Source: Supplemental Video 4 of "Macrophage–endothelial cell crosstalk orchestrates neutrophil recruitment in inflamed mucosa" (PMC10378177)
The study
The authors use intravital microscopy of the intestine in anaesthetised mice inflamed with LPS to ask whether macrophages, including those touching blood vessels, influence how neutrophils behave at the vessel wall, and whether macrophage TNF-α plays a part.

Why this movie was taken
It shows the knockout condition of a bone marrow chimera experiment; a companion movie shows mice given wild-type marrow. Here TNF-α-knockout marrow was grafted into irradiated CX3CR1-EGFP reporter mice, so that donor-derived macrophages lack TNF-α; imaging was about 8 weeks after grafting, with LPS given to inflame the gut. Donor macrophages carry no EGFP. The exposed small intestine is viewed from the serosal side by spinning-disk confocal. Blue: PECAM-1 (CD31) antibody, outlining blood vessels. Red: Ly6G antibody, labelling neutrophils. Single panel; the printed clock runs from 0 to 30 s in real time, 25 frames (about 1.2 s apart). The fields were chosen to contain venules 30–50 µm wide; no scale bar is shown.

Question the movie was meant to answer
How do neutrophils behave inside and along the walls of inflamed gut vessels in this chimera over 30 s?

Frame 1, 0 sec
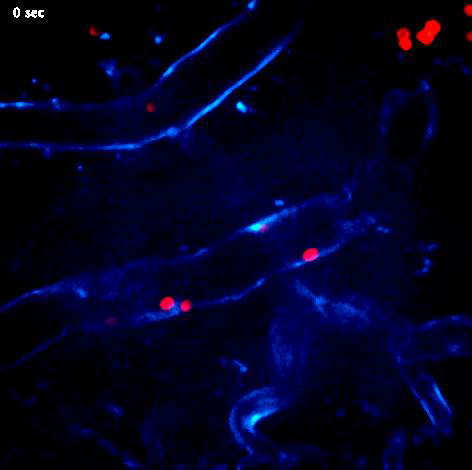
Neutrophils are distributed along a gut microvessel whose wall decides which of them stop. LPS makes endothelium inflamed: in other tissues, TNF-α from macrophages and other cells raises endothelial selectins and ICAM-1. Selectins let neutrophils tether and roll against the flow, and chemokine-activated integrins then bind ICAM-1 and arrest them, before crawling and exit. Here marrow-derived macrophages cannot make TNF-α, so the test is whether neutrophils still slow and hold on. Donor neutrophils lack it too, while endothelium and other radioresistant host cells can still make it. Macrophages are not displayed.

PECAM-1 outlines two larger vessels. The lower one, probably a venule given its irregular wall and the smaller branches apparently meeting it, has a handful of Ly6G-positive neutrophils, mostly at its margins: one lies against the wall near the branches, two sit close together farther along, and dimmer ones are probably partly out of focus. The straighter upper vessel holds one faint cell in its lumen. A brighter cluster lies beyond any clear PECAM-1 outline, so these cells may have left the blood or occupy a vessel outside the focal plane. Wall contact is thus present without crowding, but one frame cannot separate rolling from firm arrest or passing cells.

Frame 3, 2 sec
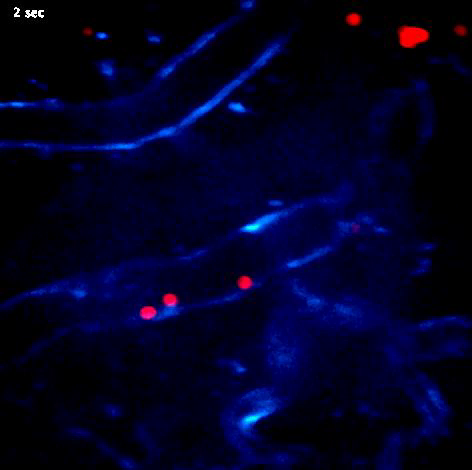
Neutrophils along the lower vessel are probably rolling, with selectin bonds at the inflamed wall slowing but not stopping them. Matched by shortest steps, three Ly6G-positive cells advance along the same wall toward the branched end by roughly one to three cell diameters between frames, while PECAM-1 landmarks hardly shift. That is much slower than free flow in venules generally, and much faster than crawling. The lead cell dims, probably as it leaves the focal plane. A fourth seems to hold beside a PECAM-1-rich patch, so one cell may be arrested, though at this frame rate a replacement could look the same.

Adhesion thus persists despite TNF-α-deficient marrow, perhaps through host TNF-α, LPS acting directly on endothelium, or other cytokines. The upper vessel's cell, if it is the same one, shifts by less than half a diameter in the first second, unlike a freely flowing cell, and is gone by 2 s.

In the outlying cluster, most cells come and go too fast for migration through tissue, so these are probably inside a poorly outlined vessel. One position among them stays occupied throughout, so one cell there may be held or already outside the blood.

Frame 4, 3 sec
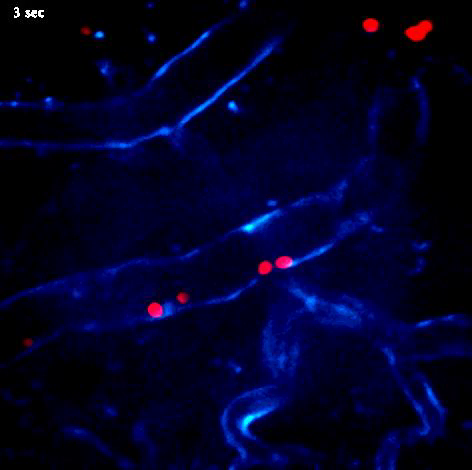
Neutrophils keep rolling along the same venule wall, but at uneven speeds, as expected if selectin bonds form and break differently for each cell. By shortest-step matching, the rearmost of the earlier trio advances about half a cell diameter past steady PECAM-1 landmarks, the next about one, and the leader one and a half or more. The slow cell could be held by more bonds, perhaps including partly activated integrins.

An extra Ly6G-positive cell now sits just ahead, an oval overlapping the wall near the branches. It may be flattened by adhesion, blurred by motion, or two cells. The PECAM-1 outlines have also sharpened, so a slight focus shift could have revealed it, or faster cells may have swapped places. Another dim cell appears at the opposite end of this vessel, probably a new arrival.

Correction: the cell suspected of arrest beside the PECAM-1-rich patch is not shown to be held there; slow rolling or replacement fits better.

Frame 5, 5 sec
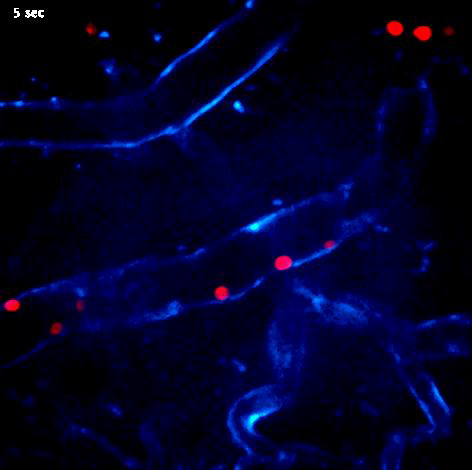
Neutrophils keep feeding into the venule from the unbranched end and rolling toward and past the branches, so selectin-like capture continues without visible build-up. The cell beside the PECAM-1-rich patch has gone, exposing the patch and arguing against arrest there. One Ly6G-positive cell now touches the wall farther along; whether it is the bright cell or its dimmer neighbour is unclear. At the branch opening, after allowing for a small tissue shift, the simplest match has the trailing cell advancing about one diameter and the oval cell about three, dimming as it goes. The oval cell was therefore probably not firmly adherent, although swaps remain possible. A bright cell appears at the opposite wall upstream, and another faintly in the lumen.

In the outlying cluster, neighbours on either side move the same way by about one diameter, supporting flow or rolling in a poorly outlined vessel. Between them one cell moves only with the tissue, in the place occupied since 0 s, so it may be firmly held or outside the blood. The faint cell beyond the upper vessel likewise stays beside its PECAM-1 spot.

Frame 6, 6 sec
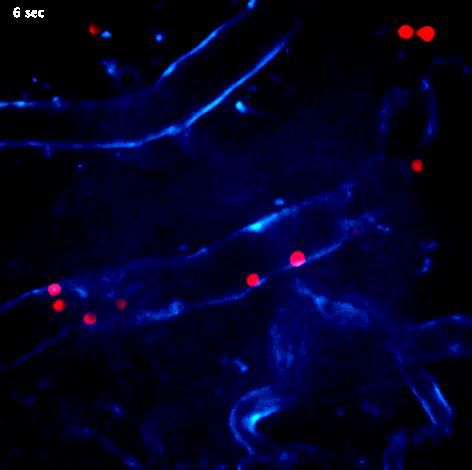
Neutrophils roll along both walls of the venule in the same direction but at different speeds, so transient bonds still fit better than firm arrest. By simplest matching, and after allowing for a small tissue shift, the cell at the branch opening advances a little under one diameter, while the one behind it advances about two and narrows the gap. The wall probably brakes each cell according to its own bond number or the local ligand density. The dim leader moves on and almost fades from focus.

Upstream, the opposite-wall cell and two dimmer cells probably each advance two to three diameters, and a further cell joins them, so supply continues without build-up. Another appears beyond the vessel's far end; its origin is unclear.

In the outlying cluster, the cell that has kept its place since 0 s again moves little more than the tissue while another closes on it, suggesting firm adhesion or a position outside the blood rather than slow rolling. The faint cell beyond the upper vessel again keeps its place beside its PECAM-1 spot, strengthening the case that it is stationary.

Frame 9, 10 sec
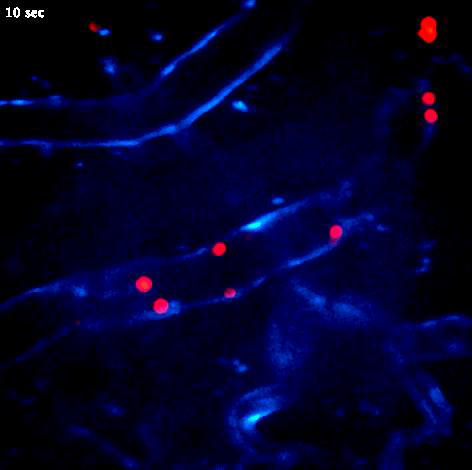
Neutrophils keep rolling through the venule and none visibly arrests along its wall over these seconds, so capture and release stay balanced. By shortest-step matching, two Ly6G-positive cells entering from the unbranched end move about one to two and a half diameters per frame at fairly even speed. A third, probably the opposite-wall cell, takes much longer, uneven steps of about three to five diameters, as if its bonds were fewer or it detached briefly. The cell at the branches slows to about one diameter; whether it or a neighbour nearer mid-lumen then reaches the far end is unclear.

Beyond the venule, the cell of unclear origin moves along one wall of a short PECAM-1-lined vessel, slowing as it heads toward the outlying cluster, with another behind it. The cluster therefore probably lies along this vessel's continuation. There one cell holds its place while another reaches it, so firm adhesion is plausible despite TNF-α-deficient marrow. The cell beyond the upper vessel still moves only with the tissue.

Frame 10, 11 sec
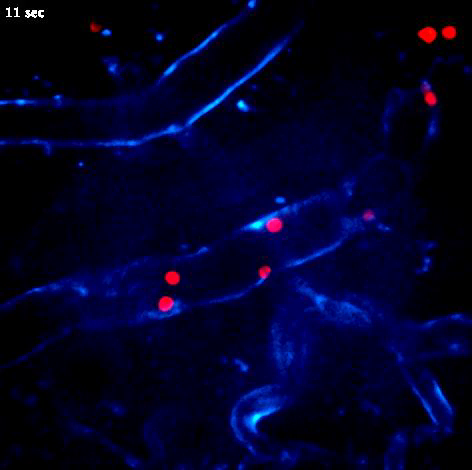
Neutrophils are still mostly rolling through the venule, each wall braking its cells to a different degree, but one cell now nearly stops. By shortest-step matching, the Ly6G-positive cell beside the PECAM-1-rich patch near the unbranched end shifts by only a fraction of a diameter, roughly the tissue drift, while the cell just lumenward passes it by almost two diameters. It could be held by clustered selectin bonds or early integrin binding to ICAM-1, but one interval cannot establish arrest, and replacement remains possible. The opposite-wall cell again takes the longest step, nearly four diameters, to lie along the wall, and the cell nearing the branches covers two to three. The leader moves on about two diameters and dims.

In the short vessel beyond, two cells probably each advance about one diameter. In the outlying cluster one cell stays while its neighbour separates, so adhesion there is selective. TNF-α-deficient marrow therefore still permits brief holding, without accumulation here.

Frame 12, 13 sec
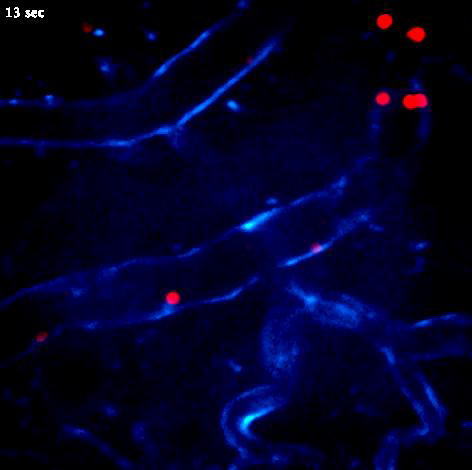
Most neutrophils clear the venule faster than new ones enter, while brief holds show that its wall still grips some cells despite TNF-α-deficient marrow. The cell suspected of arrest beside the PECAM-1-rich patch stays in place for another second, then, after allowing for tissue drift, probably moves on by about one diameter. A reversible hold, perhaps by selectin bonds or weakly activated integrins, fits better than firm arrest, although replacement is possible.

The branch cell probably steps about one diameter, then three, as if it lost bonds. The opposite-wall cell and the dim leader each move two to three diameters, then lose their identities. The lumen cell fades from view and another appears upstream.

Three neutrophils then appear together in the short vessel, too quickly to trace, so a burst of faster cells or entry into focus could explain them. In the outlying cluster, one cell with a pointed profile stays within about half a diameter, supporting longer-lasting adhesion. The cell beyond the upper vessel remains stationary.

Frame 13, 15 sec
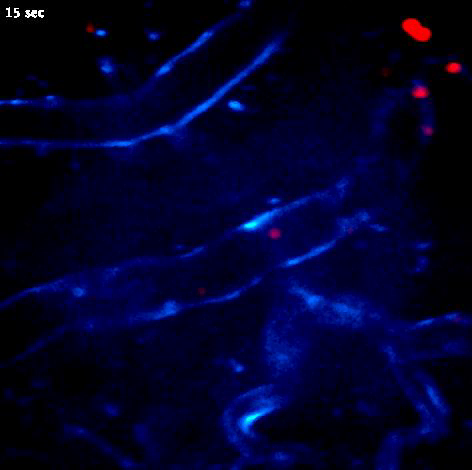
The venule wall lets go of the neutrophil it had been slowing, so that hold was brief and reversible. The PECAM-1-rich patch near the unbranched end is now bare; a dim Ly6G-positive cell about two diameters downstream may be the same cell drifting out of focus, though the match is uncertain. The wall-hugging cell past the branches probably rolls two to three diameters, dimming as it goes. Another appears in the lumen off the opposite wall, with no close predecessor, so it probably travelled faster with few or no bonds.

The trio in the short vessel breaks up within one interval, favouring a passing burst over arrest. One cell lies about half a diameter from an earlier position, perhaps still held, while another, dimmer one appears behind it along the wall; slightly softer PECAM-1 outlines suggest a focus shift contributes to the dimming.

In the outlying cluster, the long-held cell again moves little more than the tissue, and a neighbour now touches it. Stable holding without TNF-α from marrow-derived cells thus remains local, while the venule gains no adherent cells.

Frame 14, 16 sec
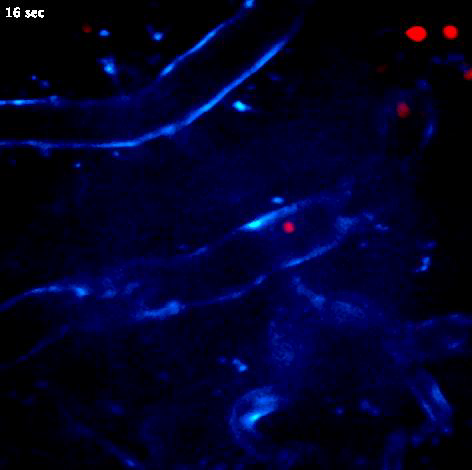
The venule is nearly clear of neutrophils in this focal plane, and the one Ly6G-positive cell left appears braked rather than carried freely. After allowing for tissue drift, it probably advances about one diameter and stays slightly off the visible side wall. At that speed, it may be bonded to the vessel's roof or floor. This weakens the earlier idea that this cell had few or no bonds, unless it was captured only now. The dimmer upstream cell vanishes, by release or loss of focus, as some PECAM-1 outlines also change.

In the short vessel, the cell suspected of being held has left its place, so firm arrest is unlikely there. Another lies farther into the lumen, but its origin is unclear. In the outlying cluster, the touching pair separates. The cell with a pointed edge keeps its place, while its neighbour probably slips past it, moving between two and three diameters. Local holding therefore persists despite TNF-α-deficient marrow.

The faint cell beyond the upper vessel shifts about half a diameter from its PECAM-1 spot, possibly through tissue motion between channels.

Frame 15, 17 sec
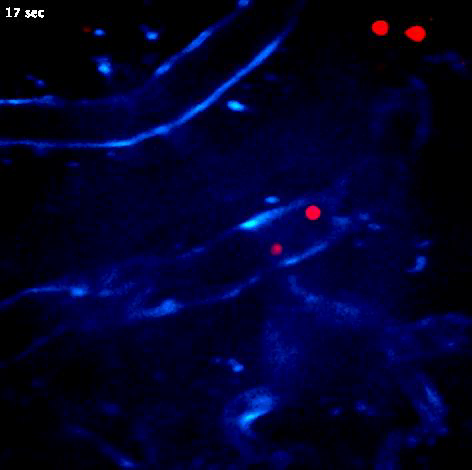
Neutrophil traffic resumes in the venule, and the wall still slows cells without retaining them. The lone Ly6G-positive cell probably rolls on by about two diameters toward the far end, faster than in the last interval, as if fewer bonds held it. It also looks brighter and larger and lies nearer the side wall, so it may have come into focus as it moved around the vessel's curve, though a swap is possible. A dimmer cell now sits near the wall by the branch opening; with no visible predecessor, it could have come quickly from upstream, from the branch or from another depth.

The short vessel's lumen cell has gone, so it was not arrested. In the outlying cluster the pointed cell holds again, while its neighbour disappears and another appears on its other side. Firm adhesion thus stays local despite TNF-α-deficient marrow.

The held cell and the faint cell beyond the upper vessel barely move while PECAM-1 shifts, supporting tissue motion between channels.

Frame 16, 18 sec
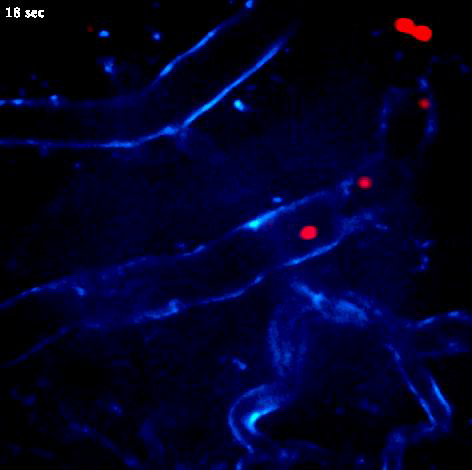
The venule's grip loosens downstream: both neutrophils keep rolling, but the leader speeds up. After allowing for tissue drift, the simplest match carries it nearly four diameters toward the short vessel, about twice its last step and away from its side wall, as if bonds broke faster than new ones formed, though a swap is possible. The cell by the branch opening covers about two diameters and now lies off both side walls, so any bonds are probably on the roof or floor. It brightens while the leader dims, and PECAM-1 outlines sharpen, so focus has probably changed too. The newly sharp branches hold no Ly6G-positive cells, giving no sign that they feed this traffic.

A dim neutrophil lies along the short vessel's far wall, with no visible predecessor. In the outlying cluster, the pointed cell moves only with the tissue, while its neighbour probably advances about one diameter and touches it. Adhesion there persists despite TNF-α-deficient marrow, while the venule still retains no cell.

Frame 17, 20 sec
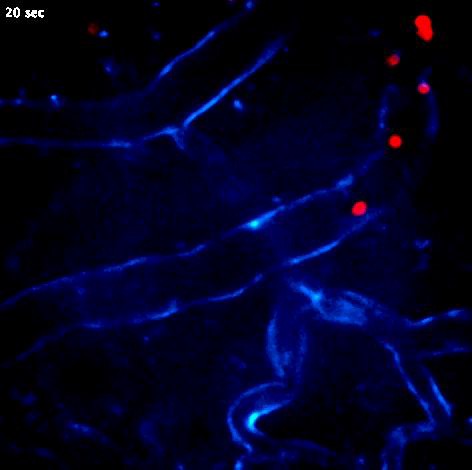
Neutrophils roll out of the venule and around its bend, and each cell's speed probably depends on how many bonds it keeps with the wall. By simplest matching, the cell from the branch opening advances about three and a half diameters, faster than before, and now lies close to the branch-side wall. The leader covers slightly more than three and enters the short vessel. Along that vessel's far wall, the dimmer cell probably moves only about one diameter and now overlaps PECAM-1, as expected if the wall there brakes it more. Another appears near the opposite side, with no clear predecessor. No neutrophil replaces those leaving upstream, so local traffic falls again.

Correction: the short vessel is probably the venule's own continuation, since its PECAM-1 outline now nearly joins the venule's and the leader passes between them.

In the outlying cluster, the held cell stays while its neighbour probably slides about one diameter around it, still touching. Holding therefore still occurs despite TNF-α-deficient marrow, but remains local.

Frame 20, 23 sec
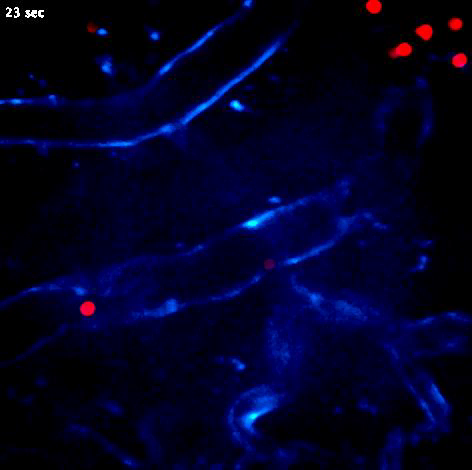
Neutrophil traffic renews as two Ly6G-positive cells appear and probably roll: one enters from the unbranched end, and a dim one without a clear predecessor appears by the branch opening. Each advances about one and a half to two diameters in the last interval.

The venule's earlier leading cells pass the bend. By simplest matching, the front one takes three-diameter steps; the one behind takes about one, then probably far more, as if its bonds gave way, though swaps are possible. The bend then empties while PECAM-1 outlines soften and new wall detail appears, so focus loss may contribute.

In the cluster, the pointed cell holds while its partner separates by about a diameter, then nearly stops. Where the venule's continuation meets the cluster, one cell persists throughout and another joins it; both barely move at the end. Without TNF-α from marrow-derived cells, local holding may therefore extend beyond one cell, but firm arrest of the newer ones is unproven. The cell beyond the upper vessel stays put.

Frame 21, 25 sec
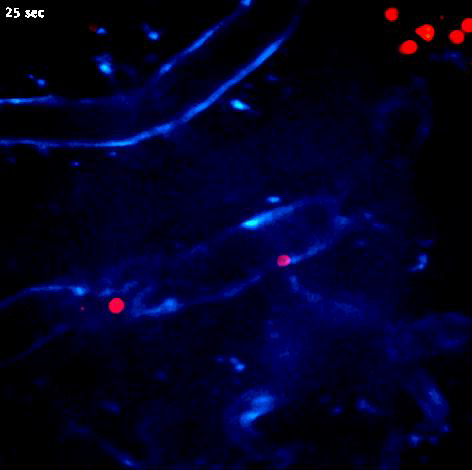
Two neutrophils keep rolling along the venule in the same direction, and the wall seems to brake them unequally. The Ly6G-positive cell that entered from the unbranched end probably advances about two diameters, while the one at the branch opening covers only about one and now overlaps PECAM-1 at the wall. More selectin bonds, or extra resistance from early integrin contact, could explain its slower pace, but one step cannot show that it is arresting. It also brightens as PECAM-1 detail changes, so it has probably come into better focus. No further cell enters clearly.

In the outlying cluster, the pointed cell holds again and the neighbour behind it shifts less than half a diameter, supporting local adhesion despite TNF-α-deficient marrow. Around them, cells shift by one to two diameters, though swaps are possible. Some that had nearly stopped have therefore probably moved on, which argues against firm arrest. The faint cell beyond the upper vessel stays in place.

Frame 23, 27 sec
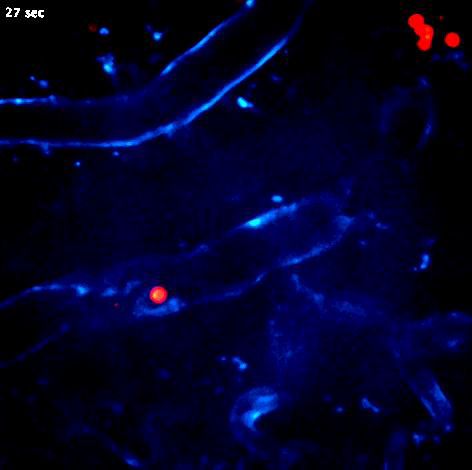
The venule lets go of another neutrophil after a brief slowing. Allowing for tissue drift, the Ly6G-positive cell at the branch opening first shifts only about half a diameter, then is gone within the next second, leaving the PECAM-1-lined wall bare. Its bonds probably failed together, returning it to the flow, although loss of focus is possible. Its slowing at 25 s was therefore probably not the start of lasting arrest. The cell behind it keeps rolling, slowing from a little over one diameter per second to about one, to lie just lumenward of the PECAM-1-rich patch. The wall may therefore be braking it more. No replacement enters.

In the outlying cluster, the pointed cell holds while two moving neighbours, one after a pause, come to touch or overlap it. A held neutrophil might capture others through L-selectin and PSGL-1, as neutrophils rolling on selectins do in flow chambers (PMC5437312), or simply impede them, but overlap in depth could look the same. Local holding persists despite TNF-α-deficient marrow, while the venule retains none.

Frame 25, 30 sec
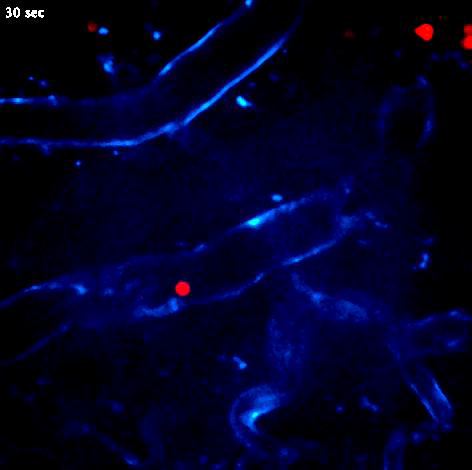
The venule's remaining neutrophil keeps rolling slowly. Allowing for tissue drift, the Ly6G-positive cell takes two similar steps of just under one diameter, passing the PECAM-1-rich patch without stopping. Such even braking suggests that selectin bonds break and re-form at a balanced rate. A gap now separates it from the side wall, so its bonds are probably on the roof or floor. A tiny Ly6G-positive dot trails it briefly, perhaps a cell fragment or a mostly out-of-focus cell.

In the outlying cluster, the two touching neighbours probably advance by half to one diameter, then just over two together, leaving the pointed cell behind. Any capture by that cell was therefore brief. One cell has occupied that place throughout the 30 s, barring an unseen exchange, which reaches the limit of the common test for adhesion of more than 30 s without moving (PMC2246221). With no clear vessel outline, it could instead be a neutrophil already outside the blood.

Without TNF-α from marrow-derived cells, neutrophils here still roll and occasionally hold, but the venule shows no lasting arrest or build-up. Attributing that to missing TNF-α requires comparison across wild-type chimeras.

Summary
In inflamed venules, selectins on the endothelium slow passing neutrophils into rolling, and activated integrins can then arrest them. Here the marrow-derived macrophages and neutrophils lack TNF-α, although host endothelium and other surviving host cells can still make it. From 0 to 13 s, several Ly6G-positive cells at a time probably rolled along the PECAM-1-lined venule, all in one direction. Most advanced about one to three cell diameters per frame, each at its own uneven speed. Brief slowing at 10–12 s and 25–26 s ended in release or loss from focus. Traffic came in bursts: the venule was nearly empty by 16 s, then more cells arrived and rounded the bend into its probable continuation by 20 s. At 30 s one cell remained, rolling ever more slowly since 25 s. In the outlying cluster, one cell, often pointed in outline, kept its place from 0 to 30 s while neighbours came and went. A faint cell beyond the straight upper vessel also stayed throughout.

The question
The movie answers it partly. In this chimera, neutrophils mainly roll and leave: by shortest-step matching they advance along the venule (2–6 and 17–20 s), pause reversibly (10–12 and 25–26 s), and neither build up nor lastingly arrest there (compare 0, 16 and 30 s). Only two cells stay put for 30 s, in the outlying cluster and beyond the upper vessel; no clear vessel outline encloses either, so they may be adherent or already outside the blood. In the companion movie of a wild-type-marrow chimera, about 15 sites stay occupied for the whole 30 s, some along vessel walls, which fits less adhesion here. Images 1.2 s apart miss most freely flowing cells and allow swaps between similar cells, and focus changes hide some. One field per condition cannot show that missing TNF-α causes the difference, or whether macrophages or neutrophils are the relevant source; that needs more mice and cell-specific deletion.

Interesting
1. *Holding is rare and local.* The cluster cell stays while neighbours pass within a cell's width (0–30 s), so adhesion may be possible where flow is slower or ligands denser, perhaps through host-derived TNF-α. Confidence is high that it stays, low for whether it is inside a vessel and for the cause. Faster volumetric imaging with ICAM-1 and E-selectin antibodies and flow tracers would test it.

2. *Rolling without conversion to arrest.* Cells slow and then speed up again (for example 15–20 s), so selectin bonds may be adequate while integrin activation or ICAM-1 is limiting. Confidence is moderate for uneven rolling and low for the mechanism. Selectin or LFA-1/Mac-1 blockade, or local TNF-α, could separate the steps.

3. *Neighbouring vessels differ.* The straight, smooth upper vessel shows only brief, scattered neutrophils (one in the lumen at 0–1 s, another at 21 s, faint ones at its walls at 7 and 13 s). It may be an arteriole, since arterioles usually support little leukocyte adhesion (PMC5438556). Yet the first cell, if it is the same one, shifted less than half a diameter in a second, which argues against simple fast flow. Confidence is moderate for the difference and low for identity. Smooth-muscle staining and flow measurement would tell.

